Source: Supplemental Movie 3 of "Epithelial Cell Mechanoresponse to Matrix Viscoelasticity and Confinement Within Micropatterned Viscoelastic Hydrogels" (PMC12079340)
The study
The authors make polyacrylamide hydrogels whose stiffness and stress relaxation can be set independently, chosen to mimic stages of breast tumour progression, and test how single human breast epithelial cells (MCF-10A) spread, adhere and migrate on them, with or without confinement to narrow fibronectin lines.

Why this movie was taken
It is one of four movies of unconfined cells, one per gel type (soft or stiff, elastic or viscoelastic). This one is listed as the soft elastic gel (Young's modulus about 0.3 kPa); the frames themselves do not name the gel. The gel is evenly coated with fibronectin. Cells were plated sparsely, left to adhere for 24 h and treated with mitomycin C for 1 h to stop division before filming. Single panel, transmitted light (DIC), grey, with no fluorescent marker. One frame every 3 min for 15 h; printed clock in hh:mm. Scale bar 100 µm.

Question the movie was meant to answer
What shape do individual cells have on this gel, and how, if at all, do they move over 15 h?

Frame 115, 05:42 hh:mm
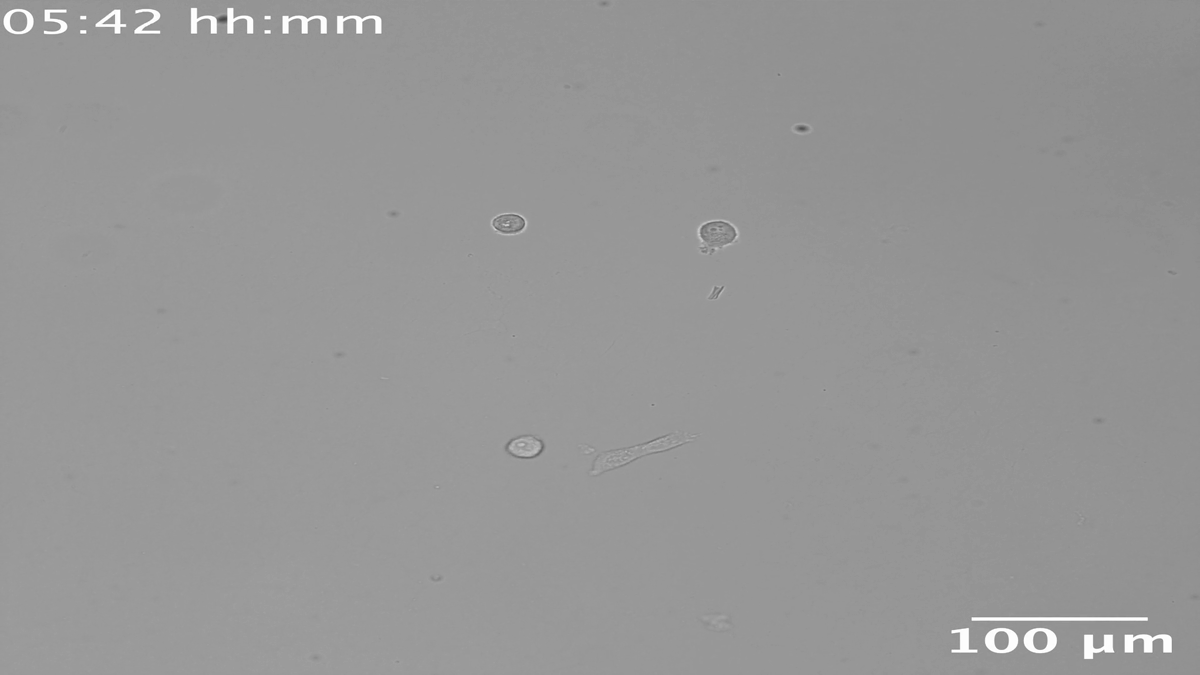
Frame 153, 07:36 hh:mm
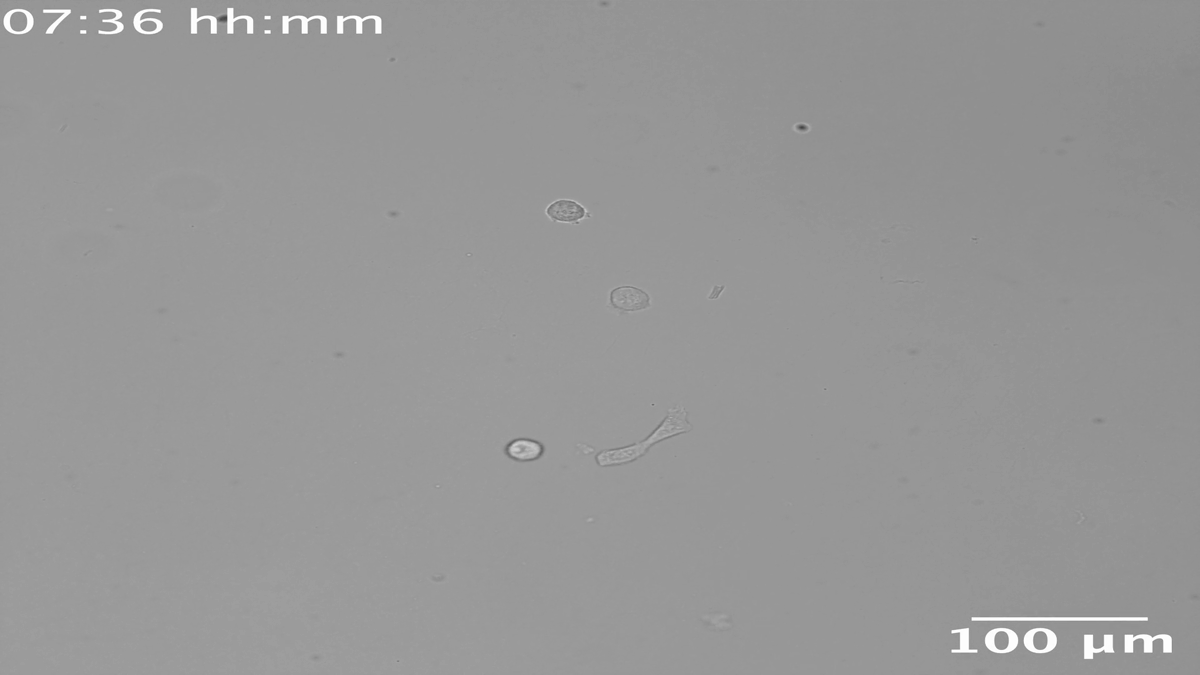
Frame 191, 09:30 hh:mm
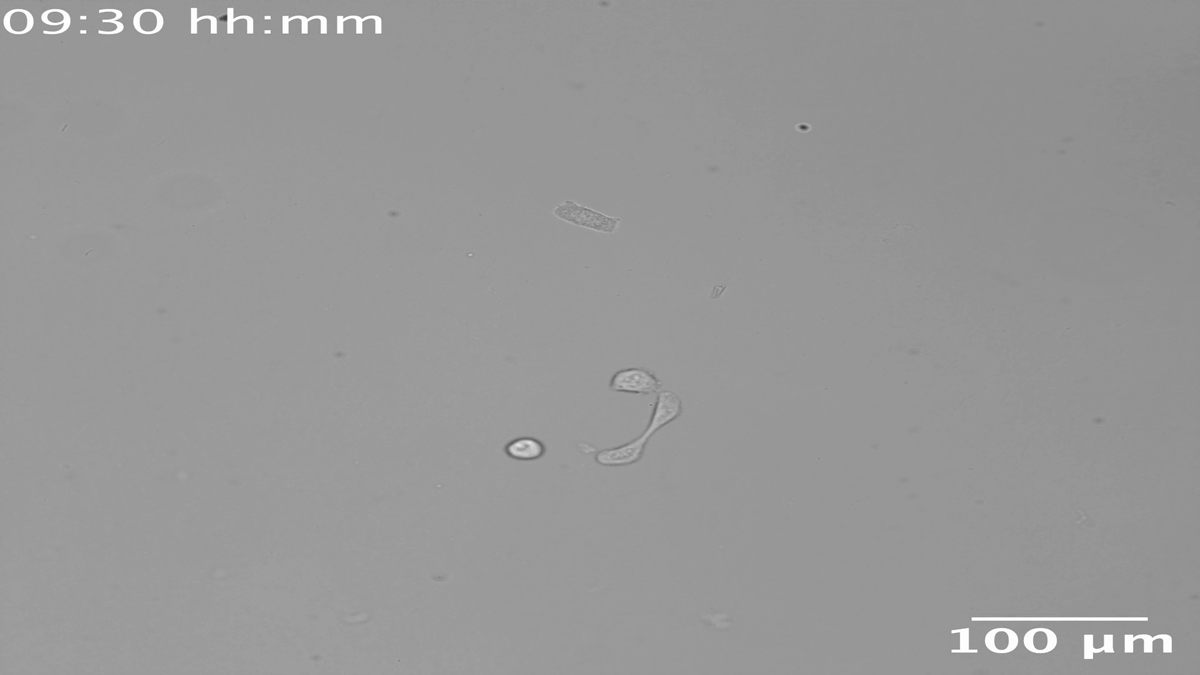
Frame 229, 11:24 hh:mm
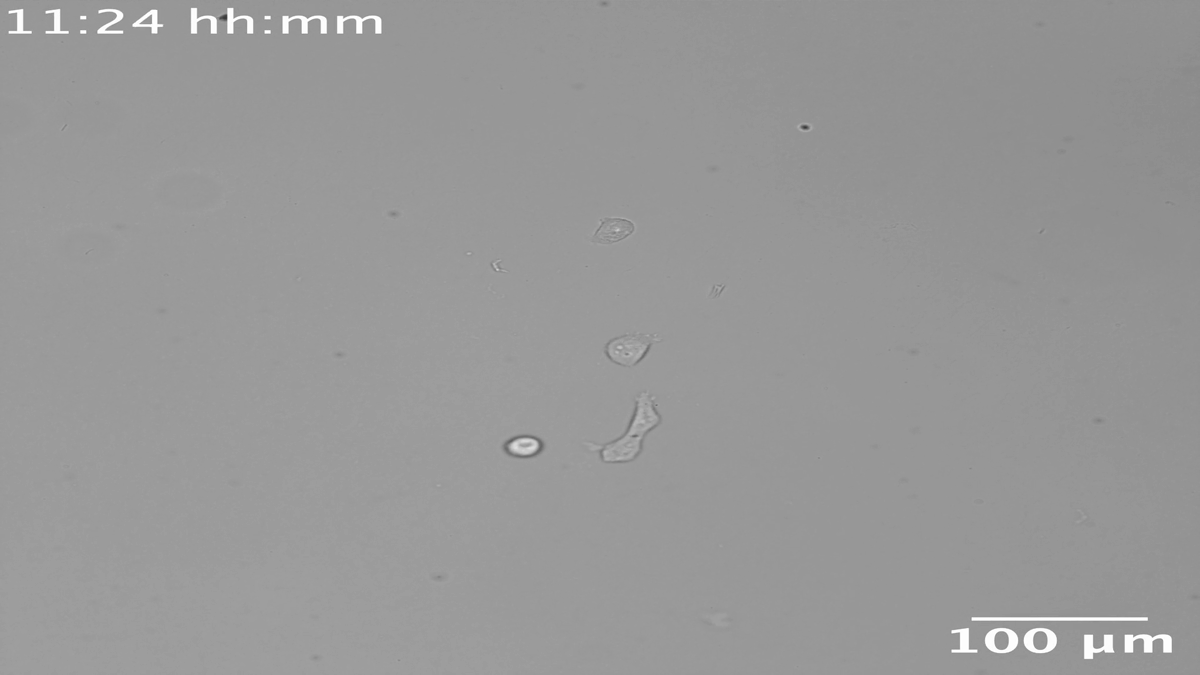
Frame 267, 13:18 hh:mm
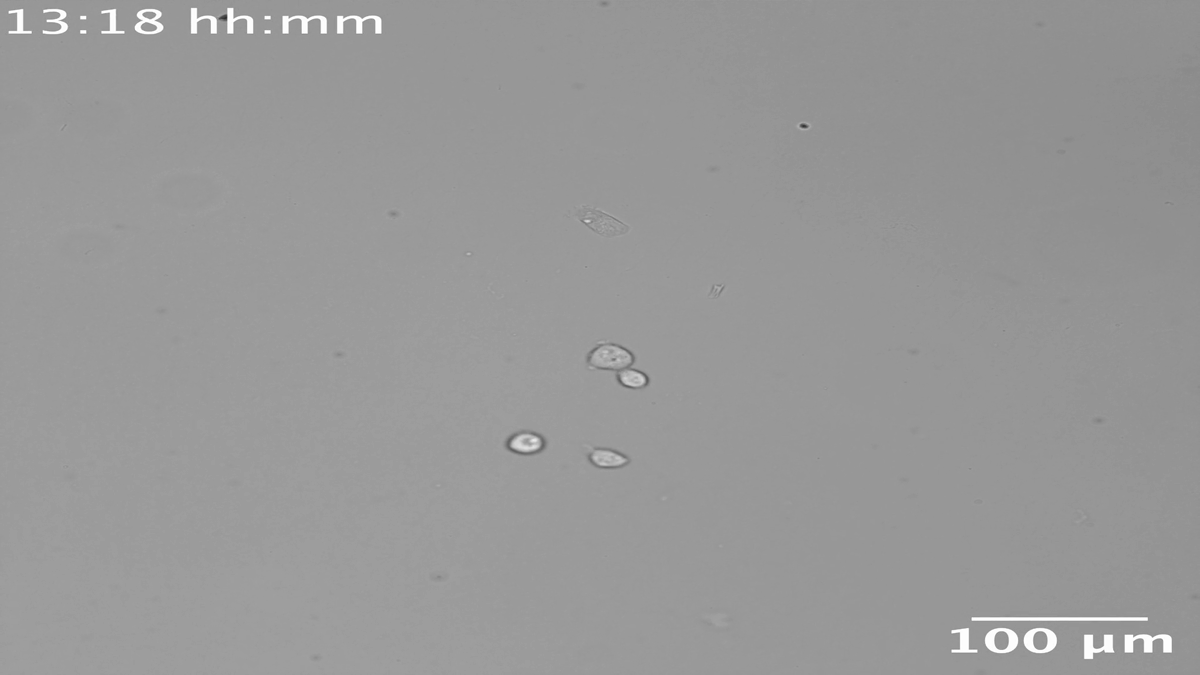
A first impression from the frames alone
The daughters stay spread only while linked end to end, and round up when the link fails. Seen: the mother stays compact. Within about 30 min of cleavage (04:12) the daughters flatten and elongate, and remain an extended pair until 12:57. When the link parts (12:57-13:00) both become small and compact, and neither re-elongates in the remaining 2 h. The right daughter still touches the visiting cell after the break but stays round, so contact alone is not enough. Inference: on a gel too soft to resist pulling, a partner pulling the opposite way may supply the resisting load that holds a stretched shape. Alternatives: a temporary post-mitotic spreading state, or late effects of mitomycin C.

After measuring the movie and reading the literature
Stretched sister cells spring back when link breaks
On a very soft gel, one pair of newly divided breast cells stayed stretched end to end for almost nine hours and then became two compact cells within three minutes of the link parting, but other cells there stretch without a link and separated cells in two sister movies stretched again, so the link is not required.

Epithelial cells on a very soft gel usually stay compact, because the gel yields when they pull. The first reader proposed that two sisters stayed spread only while each pulled against the other.

The event is real, in one pair. The mother was compact (26.6 um across, circularity 0.92) and cleaved at 04:12. Within 27 min the pair exceeded 45 um, and after frame 110 it measured 58-86 um wherever it could be separated from the visiting cell. At 12:57 it was intact; at 13:00 it was two compact cells. Each inner edge had moved about 20 um, the lower outer edge hardly at all. Area fell about 30%. There is no drift, repeated frame or brightness jump.

Two other movies show the same sequence, making 3 of 3 breaks followed by compact cells. In Movie 4 (soft viscoelastic) a pair stretched to 130 um parts between frames 110 and 111 and both cells are compact about 15 min later. In Movie 23 (soft elastic, lines) an extended pair becomes two round cells by frame 83.

The strict claim fails. In the same field 2 of 3 undivided cells stretch without a partner, one to 64 um. Of four separated cells in the other two movies, three re-elongate hours later. The two hours filmed after this break are too short to show that stretching was lost. A touching pair in Movie 23 stays compact for over six hours, so attachment alone does not stretch cells.

Cause and order are untested. Recoil towards the outer ends fits a unit under tension, but no force was measured. In Movie 4 the cells are still long just after the break; in Movie 23 both shorten while a thread is still visible, so there contraction came first. Here both fall within one 3 min interval, after the visiting cell had been attached about 36 min and the neck had narrowed. Cutting the link, with force measurement and matched unlinked sisters, would be needed.

The paper does not show this in Figures 1-4, the passages searched or the supplement text. Sister tension, recoil and mechanical rupture are established, and contact is stated to modify soft-gel shape. What remains is a clear further example, with an open question whether the link prolongs stretching.

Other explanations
1. Reverse order, about 25%: cells contract or lose grip, then the link goes. In Movie 23 both bodies shorten over frames 79-82 while a thread is still visible at frame 82; it is gone at 83, so 1 of 3 breaks shows this order. In this movie the visitor attaches at about frame 248, rounds by 253, and the neck mask narrows from 12.6 to about 10 um before the break. In Movie 4 the cells are still long just after the break (frame 111), the opposite order. In Movie 3 both fall in one 3 min interval.
2. Ordinary shape cycling, about 18%: single cells here go long and compact on their own. It explains unlinked stretching and re-stretching; it explains less well that both sisters compact together in 3 of 3 breaks.
3. Timed post-mitotic spread state, about 4%: linked phase 8 h 45 min here, about 2 h 12 min in Movie 4 (frames 66-110), so no common age.
4. Late mitomycin C or poor health, about 2%: separated cells in two movies recover; not excluded for this pair.
5. Focus or splice artefact, under 1%.

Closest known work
Nearest: PMC9730121 (opened at passages), review of bridge mechanics. Daughters pull on substrate and bridge (Burton and Taylor 1997; Lafaurie-Janvore 2013), a cut bridge recoils, and migration may rupture it. Same: sisters loaded through a link, recoil on its loss. Different: asks how the bridge is cut, not whether the link keeps cells stretched on soft gel.
PMC5823655 (opened at passages): fibroblasts tear the bridge by pulling; 40% finish within 9 h on 0.5 kPa fibronectin gel against >95% on 64 kPa. Same: long-lived bridges on a soft gel. Different: cells pre-held in suspension, later shape not asked.
PMC2711623 (opened at passages): cells on soft linear gels are small and round and keep stiffness-dependent differences unless very close or in molecular contact. Different: no sisters, no break.
PMC10511242 and PMC4571092 (not opened; abstracts only): force transmission in epithelial doublets; compliance and cytokinesis.
Left as new: only the filmed pairing of long linked stretch with abrupt two-sided compaction on this gel.

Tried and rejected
Splice, drift and brightness artefacts (none). First segmentation swelled outlines and was replaced. Watershed split of upper daughter from visitor failed at frames 285-297; values not used. Movie 1 contact is an encounter without collapse. A second pair in Movie 23 resolves from one body into two touching round cells by frame 170 and stays compact to frame 301: being attached is not enough to stretch, though this may be two cells coming apart and not a division. Nature of the link unknown: thin near frames 165-200, broad by 223-245, dark spot at 229-236; no marker. Movie 23 shapes judged by eye, not measured.

